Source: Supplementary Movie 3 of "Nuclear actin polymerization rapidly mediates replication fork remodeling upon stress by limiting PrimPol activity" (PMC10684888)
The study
The authors use nuclear actin probes in living and fixed human cells, with assays of DNA replication, to ask whether actin polymerization in the nucleus plays a part in DNA replication and in the response to mild replication stress from drugs such as etoposide or camptothecin.

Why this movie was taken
It is part of the live-imaging description of nuclear actin in replicating cells. It shows one nucleus of a U2OS (human osteosarcoma) cell stably expressing nAC-GFP, a GFP-tagged actin chromobody with a nuclear localization signal that marks nuclear actin, shown here in grey. Replicating cells were identified with a second marker, PCNA chromobody-RFP, not evident in the two frames checked. Spinning-disk confocal, z steps of 0.3 µm over 12 µm, displayed as a volume; single panel. Frames are 20 s apart; the printed clock runs from 0 to 14 min. Scale bar 5 µm. Unsure: the related figure includes untreated and etoposide-treated (200 nM) cells; the text cites this movie for unperturbed cells, but the movie has no treatment label. The protocol had 5 min dark gaps between imaging periods, and whether the clock includes them is not stated.

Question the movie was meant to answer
How is the nuclear actin marker distributed in a replicating cell, and do any distinct structures appear or change over time, where, and for how long?

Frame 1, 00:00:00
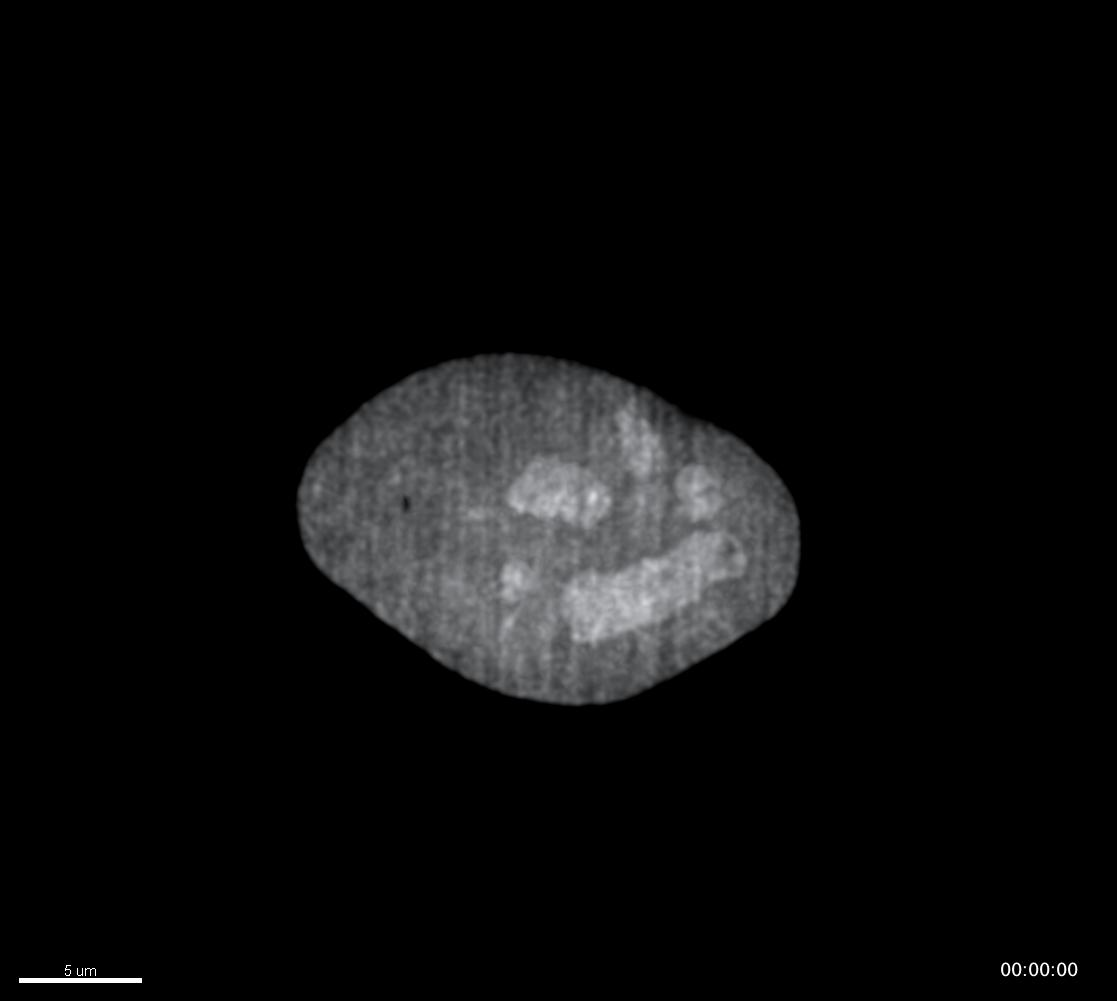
In this U2OS nucleus, the actin chromobody is mostly spread through the nucleoplasm, consistent with a largely unpolymerized actin pool and no prominent filament network yet. Actin enters the nucleus through importin-9 and leaves with profilin through exportin-6; cofilin was long placed in the import complex, but purified cofilin competes with importin-9 for actin (PMC12860355). Inside, the monomers serve chromatin remodelers and transcription, and nucleators such as formins and Arp2/3 can assemble short-lived filaments. The movie asks whether such filaments form while DNA is being copied. nAC-GFP binds both monomers and filaments, so polymerization should appear as local, thread-like enrichment above the diffuse signal.

The probe also concentrates in several sharply bounded bodies, the longest about 8 µm, which by size and irregular outline are probably nucleoli. That enrichment need not mean filaments, because NLS-tagged proteins often accumulate in nucleoli through their basic charge and a chromobody reports its own location as well as actin's. Beside the smallest body lies a faint, slender streak about 1.4 µm long, a candidate filament, but the fine parallel vertical striping is an imaging pattern that makes weak threads hard to judge. The smooth, intact nuclear outline fits interphase; S phase rests on the PCNA marker, which is not visible here.

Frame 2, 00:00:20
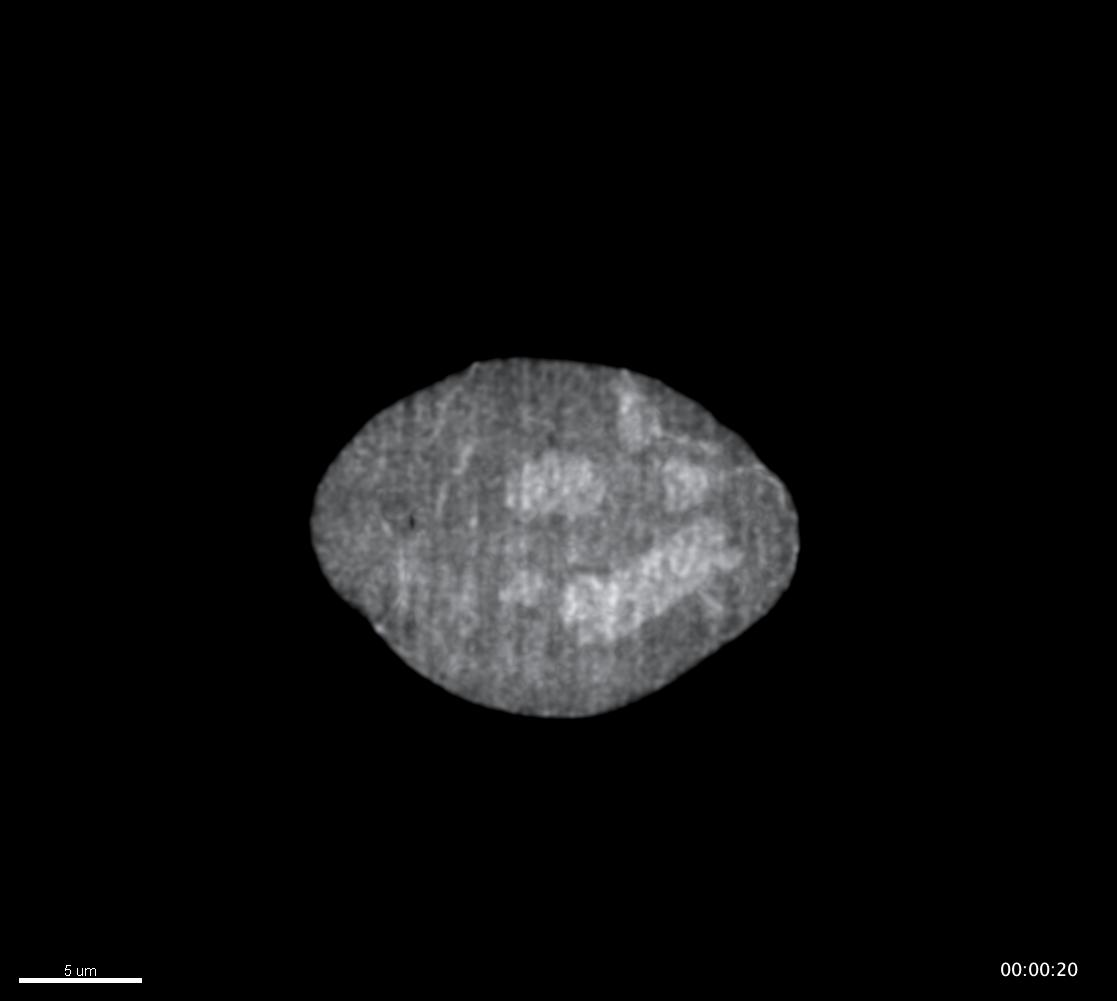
Actin has probably polymerized in several places at once, as slender nAC-GFP threads now stand out where the marker was diffuse. Near one pole, a thread about 2.6 µm long extends from a nucleolus, and another, almost 4 µm long, curves to the nuclear border and follows it. Both cross the striping, so they are more convincing than the streaks of about 3 µm between the middle nucleolus and the opposite pole, which slant only 20-30° away from it. The candidate streak beside the smallest body is no longer distinguishable, so it was short-lived, moved out of view or was never a filament.

Growing 3 µm in 20 s would need about 55 subunits per second, a modest rate: at cell-like profilin-actin levels, bare filament ends reach about 500 per second in vitro and the formin mDia1 makes them faster still (PMC6867828). No nucleator is identified here. The diffuse signal remains strong, suggesting that only a small share of actin was used.

The whole nucleus also changes in this step: the marker brightens by about 13%, the outline becomes more lemon-shaped and a bright point sits at a slight indentation. A focus shift or an uncounted dark gap may therefore lie here, so neither the assembly nor the reshaping can be timed. Filaments might pull on the lamina, but cytoplasmic forces could also reshape it.

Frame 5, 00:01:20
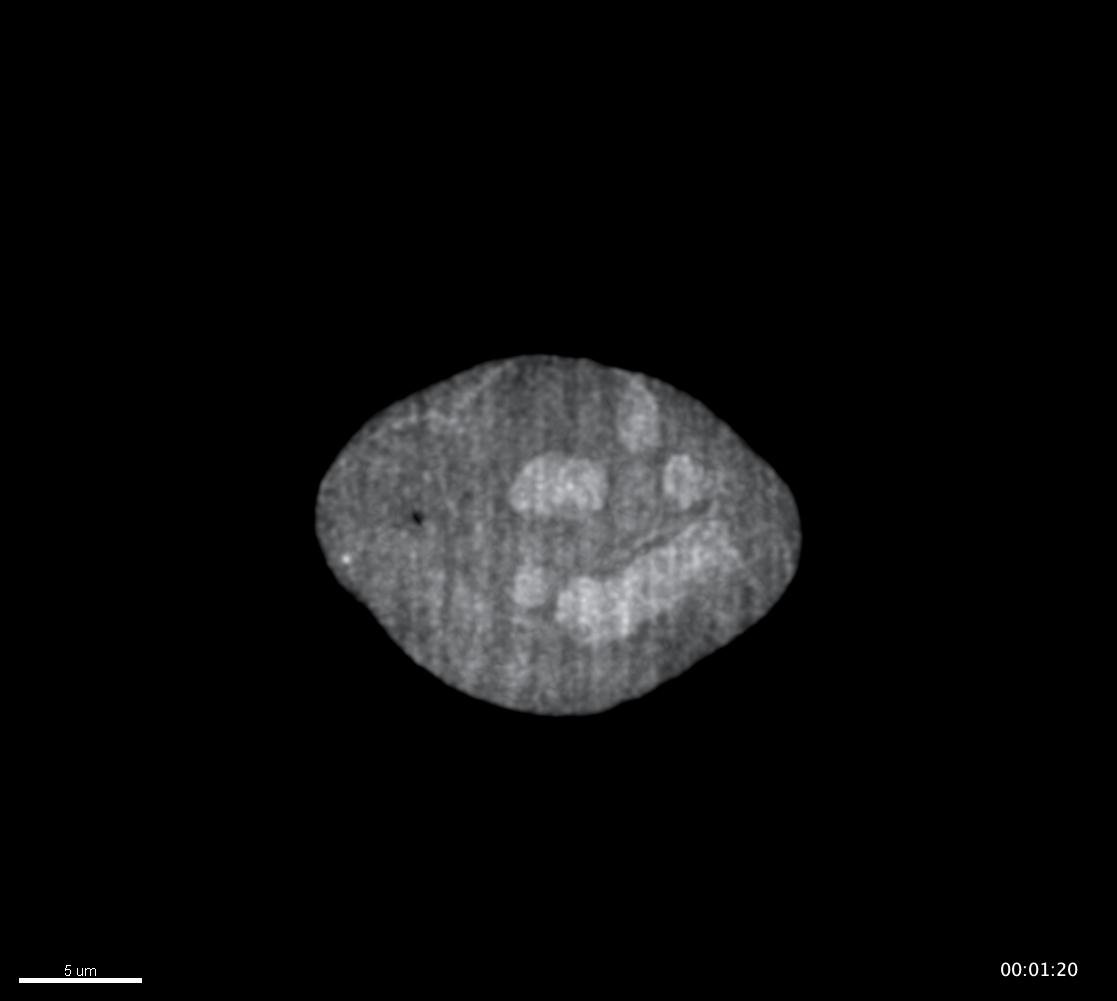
The nucleus is turning over its actin filaments within tens of seconds rather than building a lasting network. At 00:40 the thread beside the upper nucleolus persists, while new streaks of almost 2 µm appear beside the smallest nucleolus and between the middle and a small upper one. By 01:00 these are gone and a curved thread about 7 µm long runs from near the opposite pole past the smallest nucleolus to the large one; another, almost 4 µm long, lies inside the border beyond the large nucleolus, where a shorter one began at 00:40. By 01:20 both have disappeared and a new thread of about 6 µm curves close to the border on the opposite side. A faint line along the large nucleolus lasts through 01:00 and 01:20.

Building 7 µm in 20 s from one end would need about 130 subunits per second, which profilin-actin can supply in vitro, so one fast end, several filaments joining or movement into view all fit. Pure actin shrinks from its ends too slowly for such a loss. Cyclase-associated protein with cofilin can strip a pointed end at about 44 subunits per second in vitro (PMC6876572), roughly 2.4 µm in 20 s; losing 7 µm that fast suggests severing as well, or movement out of the visible layer.

The nucleoli keep their places and the lemon shape persists as threads come and go, which weakens my idea that they pull on the lamina. A new bright point near one pole could be a filament cluster or a probe aggregate.

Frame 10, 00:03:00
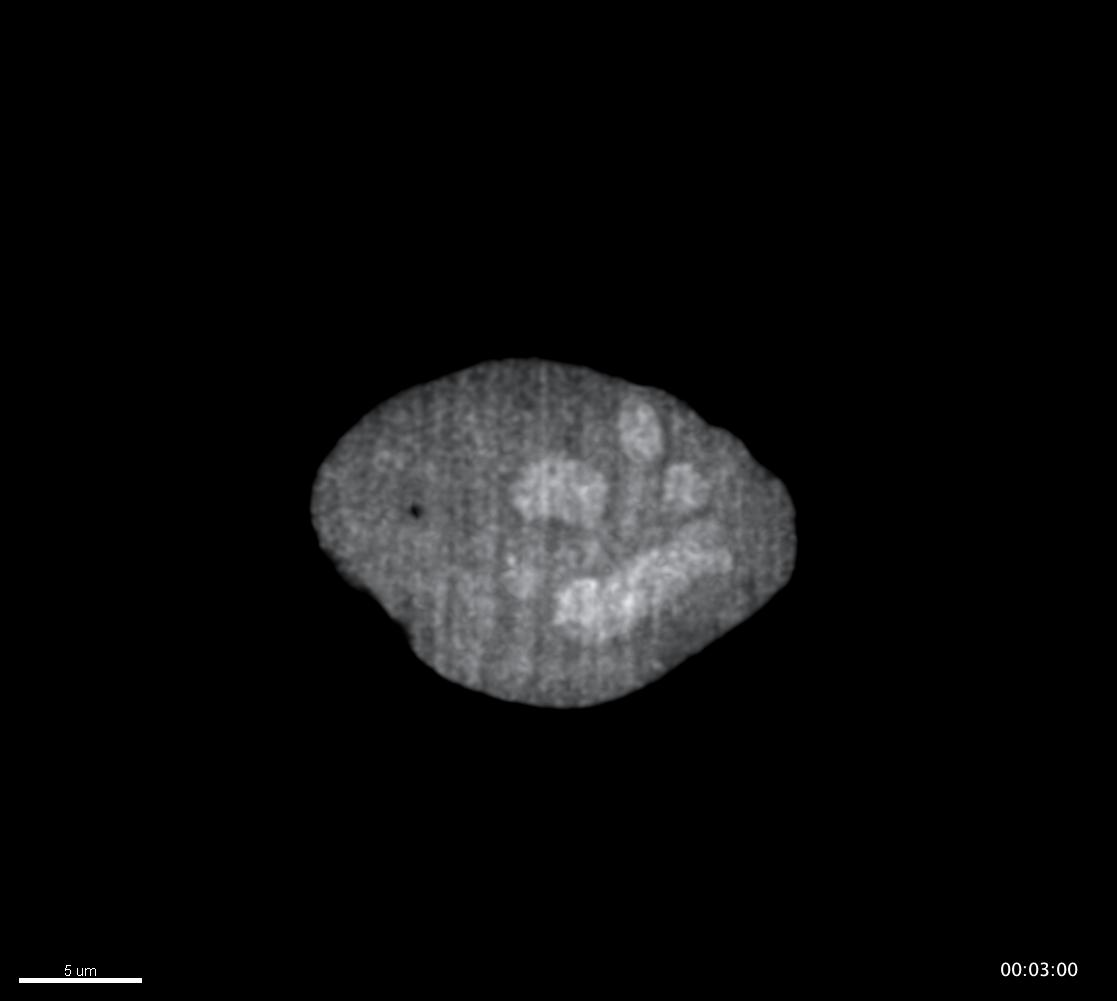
The nucleus goes through a burst of actin assembly and then falls quiet. By 01:40 the faint arc near the border had become part of a connected set of threads, one running about 5 µm from the border to the middle nucleolus and another reaching toward the nearby pole, while a shorter thread linked a small nucleolus to the opposite side. The junctions could be Arp2/3 branches or crossing bundles; they are not resolved here.

Only fragments remained at 02:00, and no clear thread is visible from 02:20 on. Breaking into pieces before vanishing fits severing followed by depolymerization. However, the smallest nucleolus also fades, so part of the loss could be a shift in the visible layer. The bright point at the pole was gone by 02:00, making a long-lived aggregate less likely.

The border indentation deepens while threads are absent, so cytoplasmic forces probably shape it. Replication may well continue through this quiet phase, but PCNA is not visible.

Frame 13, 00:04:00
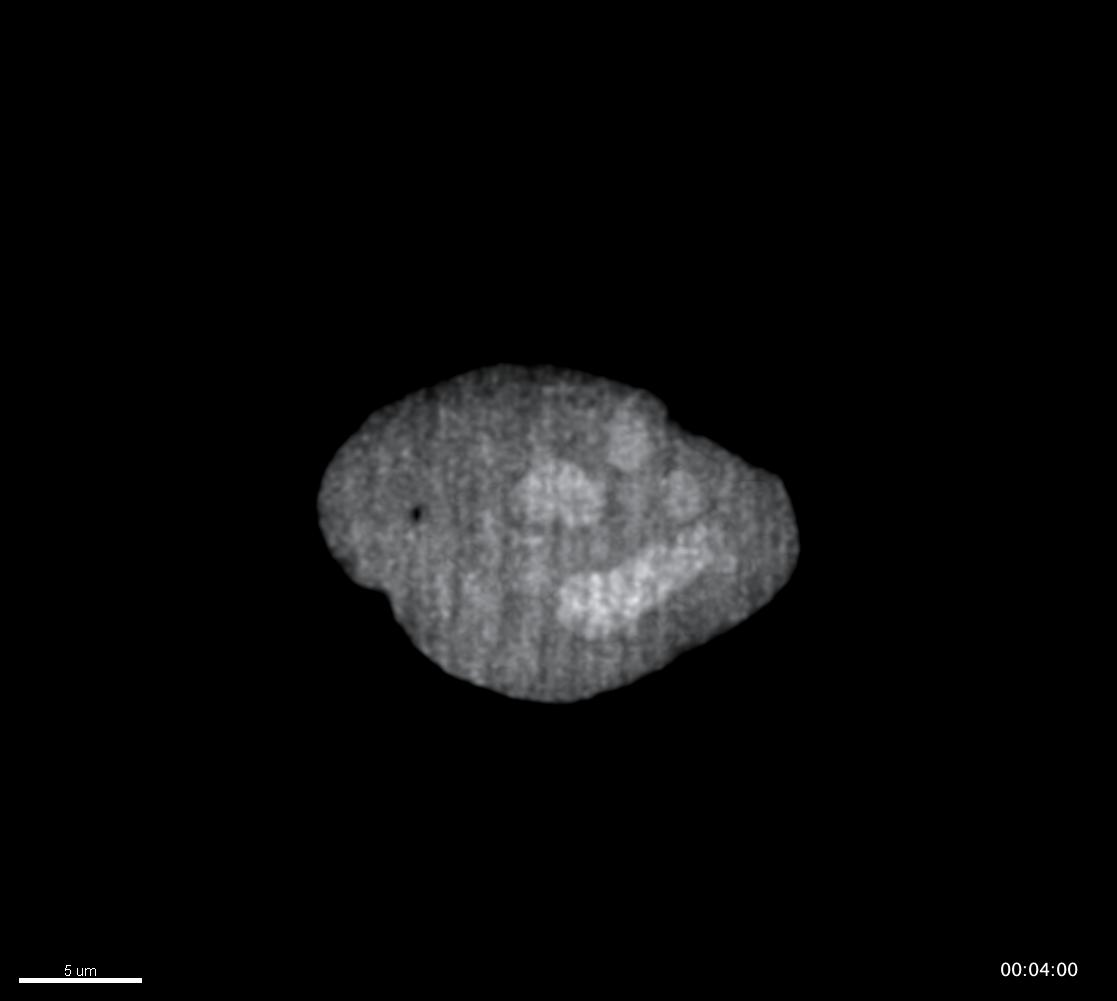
The nucleus restarts actin assembly briefly and on a small scale. Bright points beside the smallest nucleolus at 03:00 became a curved streak about 2 µm long along its edge at 03:20, while a slanted streak of about 1.3 µm appeared near the adjacent pole. By 03:40 both had gone, leaving a short streak near that pole, perhaps a moved or new filament. At 04:00 only a faint streak of about 1.2 µm remains, in a new place beside the middle nucleolus, where it crosses the striping. The 03:20 streak lay along a different side of the smallest nucleolus from the first candidate streak, about 2 µm away, so assembly near this nucleolus looks more believable but a fixed nucleation site is not shown. Nothing here shows that the site is replicating.

The envelope now folds inward by 0.5-0.6 µm at two places on opposite sides. The new notch forms beside the upper nucleolus, which shifts inward, as expected if force on the lamina is passed through chromatin. No visible thread joins the notches, so cytoplasmic force remains likelier. The two upper nucleoli dim while the large one stays bright, so they may be leaving the visible layer as the nucleus deforms, rather than bleaching.

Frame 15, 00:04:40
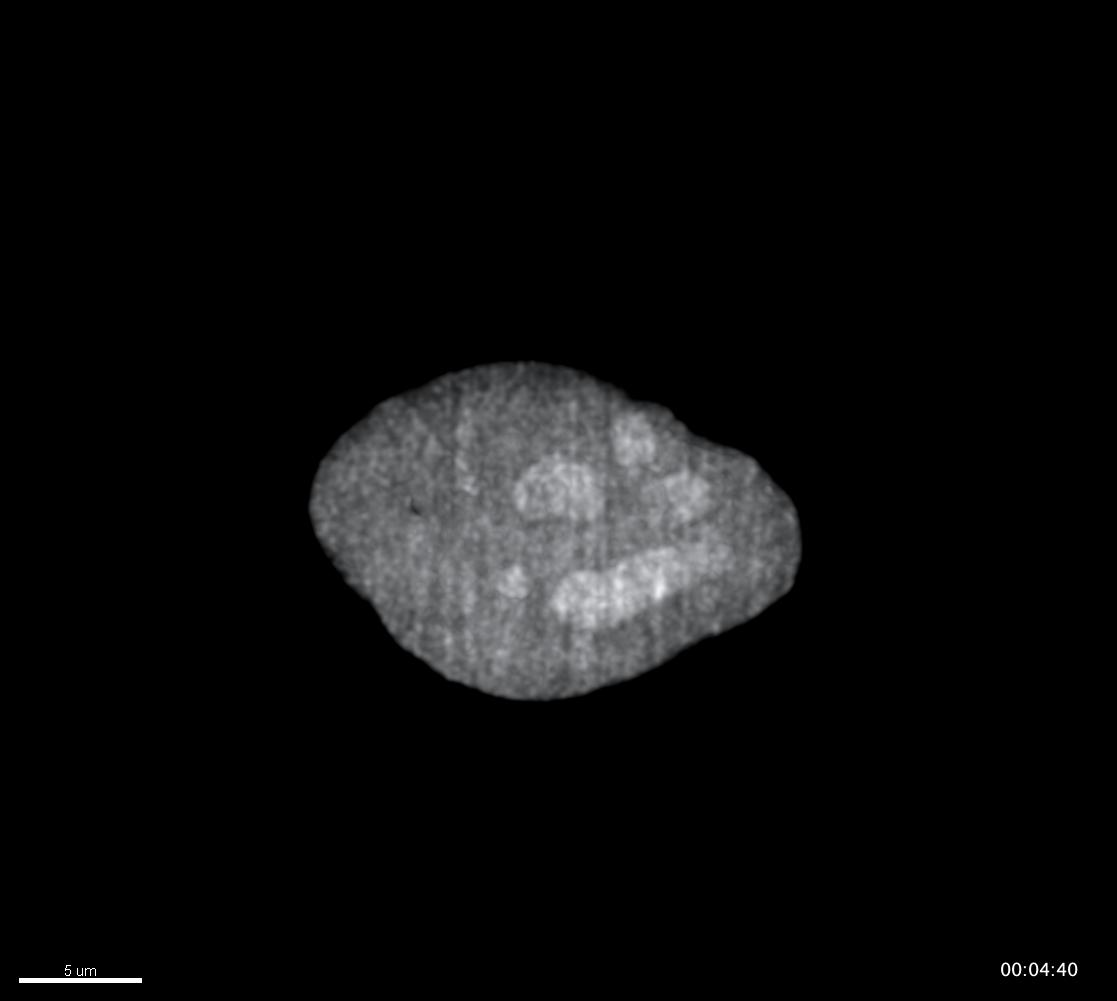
The nucleus makes another small, brief burst of actin filaments, this time in the nucleoplasm beside the middle nucleolus. By 04:20 the faint streak of 04:00 had sharpened into a thread about 1.6 µm long running across the striping, and a fainter, curved thread of about 4 µm ran from near the middle nucleolus toward the end of the large one. Neither is visible at 04:40. Assembly is therefore not confined to the edge of the smallest nucleolus. A beaded line of about 3 µm nearer the opposite pole may be a new filament, but it mostly parallels the striping.

Between 04:20 and 04:40 the nucleus seems to jump. One infolding shrinks from about 0.5 to 0.2 µm, while the one beside the upper nucleoli stays near 0.4 µm. The smallest nucleolus, faint since 03:40, is sharp again beside the large one, and a small dark hole near the opposite pole narrows to a slit. The upper nucleoli are also slightly clearer, which favours a changed visible layer over bleaching. So many changes at once suggest a focus shift or an uncounted dark gap, so the threads' loss at this step cannot be timed confidently.

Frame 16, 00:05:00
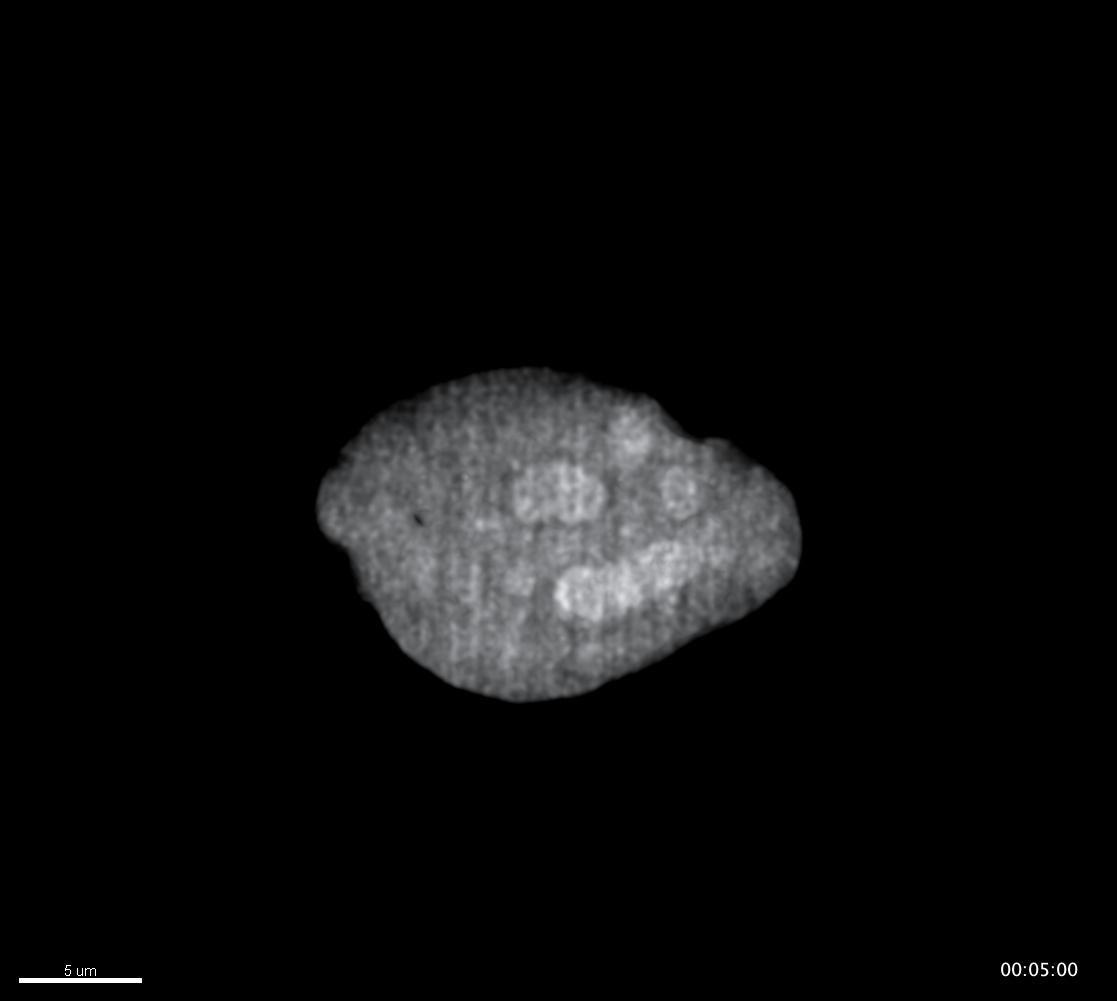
The nucleus returns to a quiet phase with no convincing actin filament, while its envelope keeps flexing. The beaded line seen at 04:40 is gone, so it was either short-lived or striping; only points and a patch of about 1 µm remain near the middle nucleolus.

The envelope infolding between the upper nucleoli and the nearby pole deepens from about 0.4 to 0.6 µm, and a new notch, roughly 0.4 µm inward, sets off a blunt lobe at the opposite pole. The opposite side therefore smoothed only briefly. Bending without visible threads again favours cytoplasmic force, though thin filaments could escape detection.

One small nucleolus and one end of the large nucleolus now look ring-like, with the chromobody stronger at the rim. It may bind or accumulate in the outer granular region more than the core, but a changed visible layer could do the same: the smallest nucleolus dims while another faint body appears nearby. Rims alone do not show polymerized actin.

